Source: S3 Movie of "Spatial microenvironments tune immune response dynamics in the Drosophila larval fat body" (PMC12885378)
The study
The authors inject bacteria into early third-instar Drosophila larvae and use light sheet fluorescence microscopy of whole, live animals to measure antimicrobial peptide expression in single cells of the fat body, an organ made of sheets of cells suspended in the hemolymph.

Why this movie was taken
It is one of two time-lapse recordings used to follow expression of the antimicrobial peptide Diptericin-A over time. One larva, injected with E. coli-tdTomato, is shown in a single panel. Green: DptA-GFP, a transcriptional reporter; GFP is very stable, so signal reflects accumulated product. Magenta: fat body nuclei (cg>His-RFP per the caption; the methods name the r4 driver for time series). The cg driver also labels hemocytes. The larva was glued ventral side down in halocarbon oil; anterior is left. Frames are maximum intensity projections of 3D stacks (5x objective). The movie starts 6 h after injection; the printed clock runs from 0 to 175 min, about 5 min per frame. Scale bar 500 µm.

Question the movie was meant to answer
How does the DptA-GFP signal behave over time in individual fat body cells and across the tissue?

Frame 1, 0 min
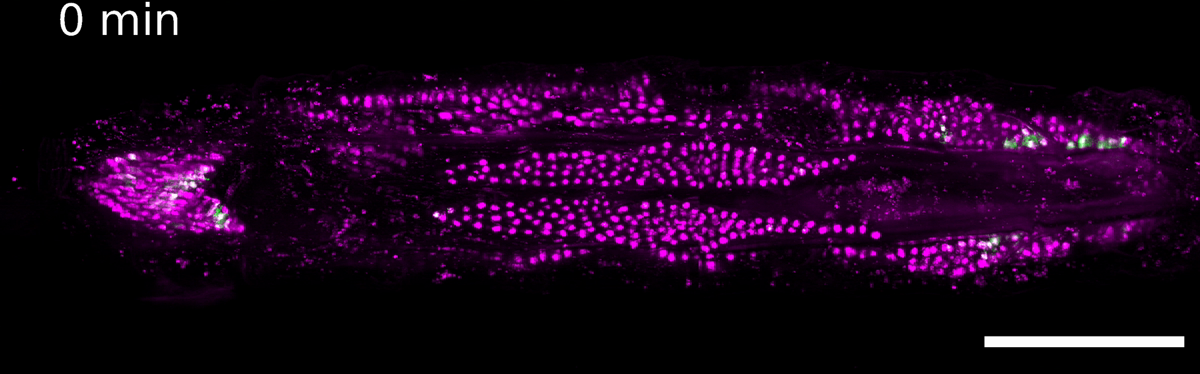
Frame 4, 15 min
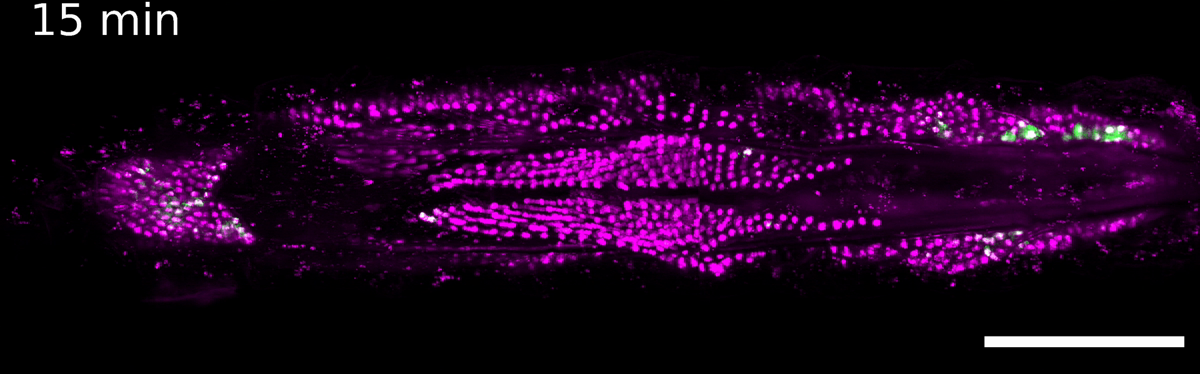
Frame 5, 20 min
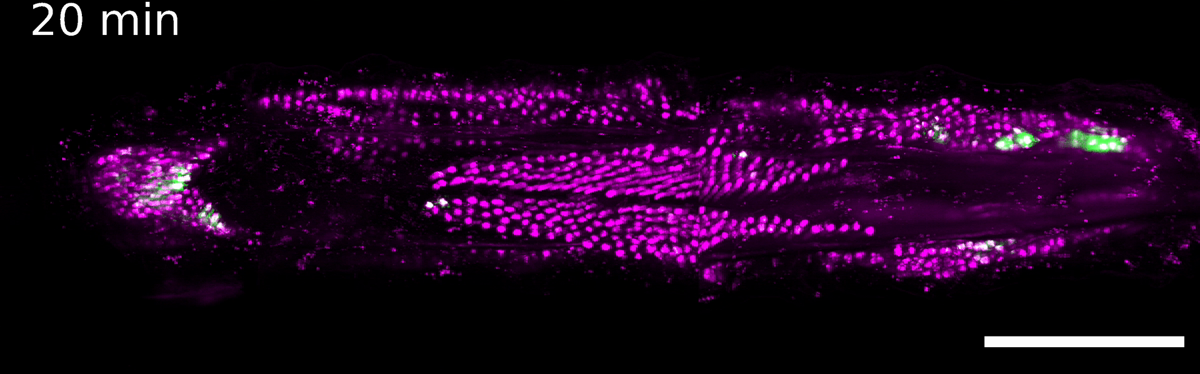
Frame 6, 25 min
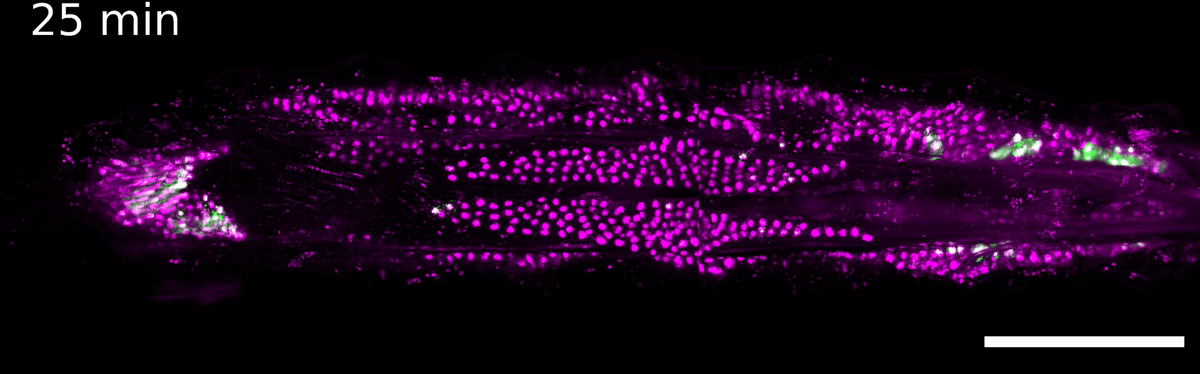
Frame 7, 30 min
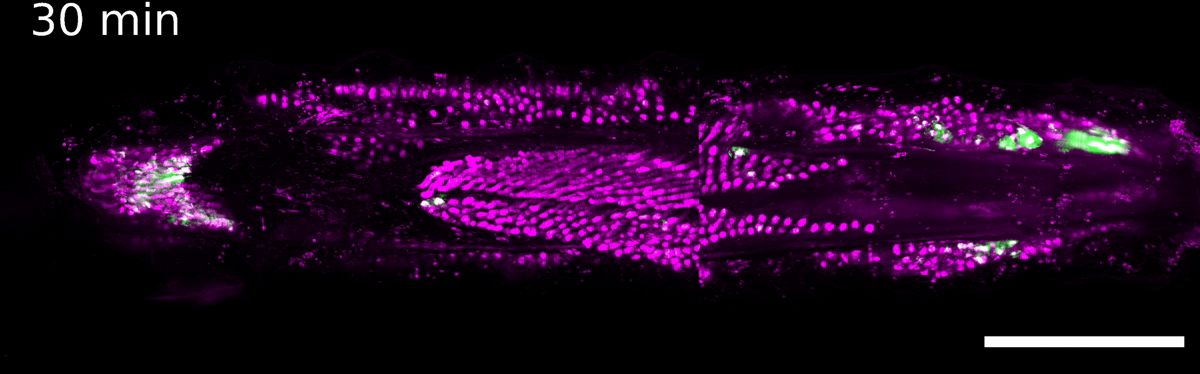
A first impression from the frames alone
The two ends of the fat body commit to DptA earlier and more densely than the dorsal ribbons. Seen: at 0 min DptA-GFP is already present in part of the anterior lobe and in a few posterior inner-margin cells, while the ribbons are almost silent. By 90-100 min the ends are densely filled and the ribbons are only scattered. No activation front travels from the ends into the ribbons. Inference: all these cells share one hemolymph, so regional sensitivity, local delivery of bacteria or peptidoglycan by circulation, or a regional difference in Imd components must contribute. Depth and light-sheet exposure could affect brightness, but hardly the absence of signal in the superficial, sharply imaged ribbons.

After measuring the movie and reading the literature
Fat body ends respond before the middle
After bacteria are injected, the front lobe and the inner rear edges of this fly larva's fat body switch on an antimicrobial gene reporter sooner and more densely than the middle strips, a regional difference that the source paper itself reports, measures and tests.

The fat body of this larva does not respond evenly. At the first frame, 6 h after injection, 18 of 100 detectable nuclei in the anterior lobe and 15 of 201 in the posterior sheets carry DptA-GFP, against 2 of 302 in the two dorsal ribbons. At 100 min the counts are 61 of 81, 81 of 159 and 90 of 296. Half the nuclei are positive by 40 min in front, by 100-110 min behind, and never in the ribbons.

Two limits come first. The rear is not densely filled as a whole: its inner half leads (47 of 80 against 34 of 79 at 100 min), and the lower rear sheet rises on its own scale no faster than the ribbons. And in the second time-lapse, S2, the rear leads the ribbons at the first frame (21 of 260 against 3 of 210) but ends no denser (82 of 214 against 104 of 224). Only the anterior lead repeats strongly, in S2 by count and in S1 by eye. The ends are also clipped, so amplitudes cannot be compared.

The ribbons are not dark because they are hard to see: their nuclei are the brightest in magenta, and the same measure later finds green in them. No front is seen in S3; positives appear in separate patches. An apparent front-to-back order in the S2 ribbons rested on its anterior tip and on unreliable links, and vanished when the tip was left out.

What causes the pattern is not tested by this movie. The source paper tests it. Overexpressing PGRP-LC.a without infection gives the same end-heavy pattern, and active Imd still leaves the middle dorsal lobes off, while a membrane reporter is near uniform. Stopping the heart does not remove the pattern. Of the first reader's options, regional sensitivity is supported, circulation is not required, and receptor level does not appear to be the limit; the limiting step lies downstream and is unidentified.

The finding is the paper's main result. The abstract states it, Fig 1D plots it in 12 larvae, and Fig 3B-C plots regional rates from these same two larvae. The authors argue for differing rates rather than delays; 'commit earlier' is a threshold statement that a higher rate alone could produce. The authors' reply to reviewers credits a 2009 oral-infection study with a similar pattern. What is left is the explicit absence of a front, seen in one larva, which follows from the paper's own account.

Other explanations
1. Local delivery by circulation as main cause: 0.05. For: dye and planktonic bacteria are enriched towards the ends with a heartbeat; in S6, another larva, most bacteria are posterior. Against: U shape without heartbeat and without infection. Bacteria are not displayed in S3, so a minor contribution is untested.
2. Regional receptor level as sole cause: 0.05. Against: PGRP-LC overexpression keeps the pattern; PGRP-LC-GFP and Relish-GFP showed no regional difference, with weak signal and an unvalidated tag as caveats.
3. Depth, light exposure, saturation or driver bias: 0.03. Against: ribbon nuclei are the brightest and the membrane reporter is near uniform. For: saturation and thick overlapping lobes exaggerate how filled the ends look. A constitutive GFP was not imaged in this larva.
4. Delay rather than rate: compatible with threshold times, not separable in a clipped movie. The paper favours rate (slope against 6 h level, R2=0.61).

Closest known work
PMC12885378 (source, opened): same observation, same larvae, with rates and perturbations; nothing of substance is left as new beyond an explicit no-front statement.
PMC12852179 (opened at keyword passages): nearest other paper opened; Hox and Wnt make thoracic and abdominal larval fat cells differ in lipid metabolism; no antimicrobial-peptide pattern in the passages read.
PMC11429692 (preprint of the source; search result only, not opened): same study.
Charroux and Royet, PNAS 2009 (not opened; named in s028): oral Ecc15 gives a spatially heterogeneous DptA pattern like this one; the source text credits an earlier oral Ecc15 study with it.

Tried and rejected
First region boxes misplaced, replaced after drawing coordinates. Front searched by binning along x: none in S3. The S2 ribbon gradient of a check collapsed when the anterior bin was excluded and its links proved unreliable. Thresholds 30, 60, 120 tested. Normalised rise did not separate the lower rear sheet from the ribbons in S3. Rear compared with ribbons in S2: no lasting lead. Repeated frames and magenta brightness checked. S6 bacteria are from another larva at 3 h and cannot be matched.

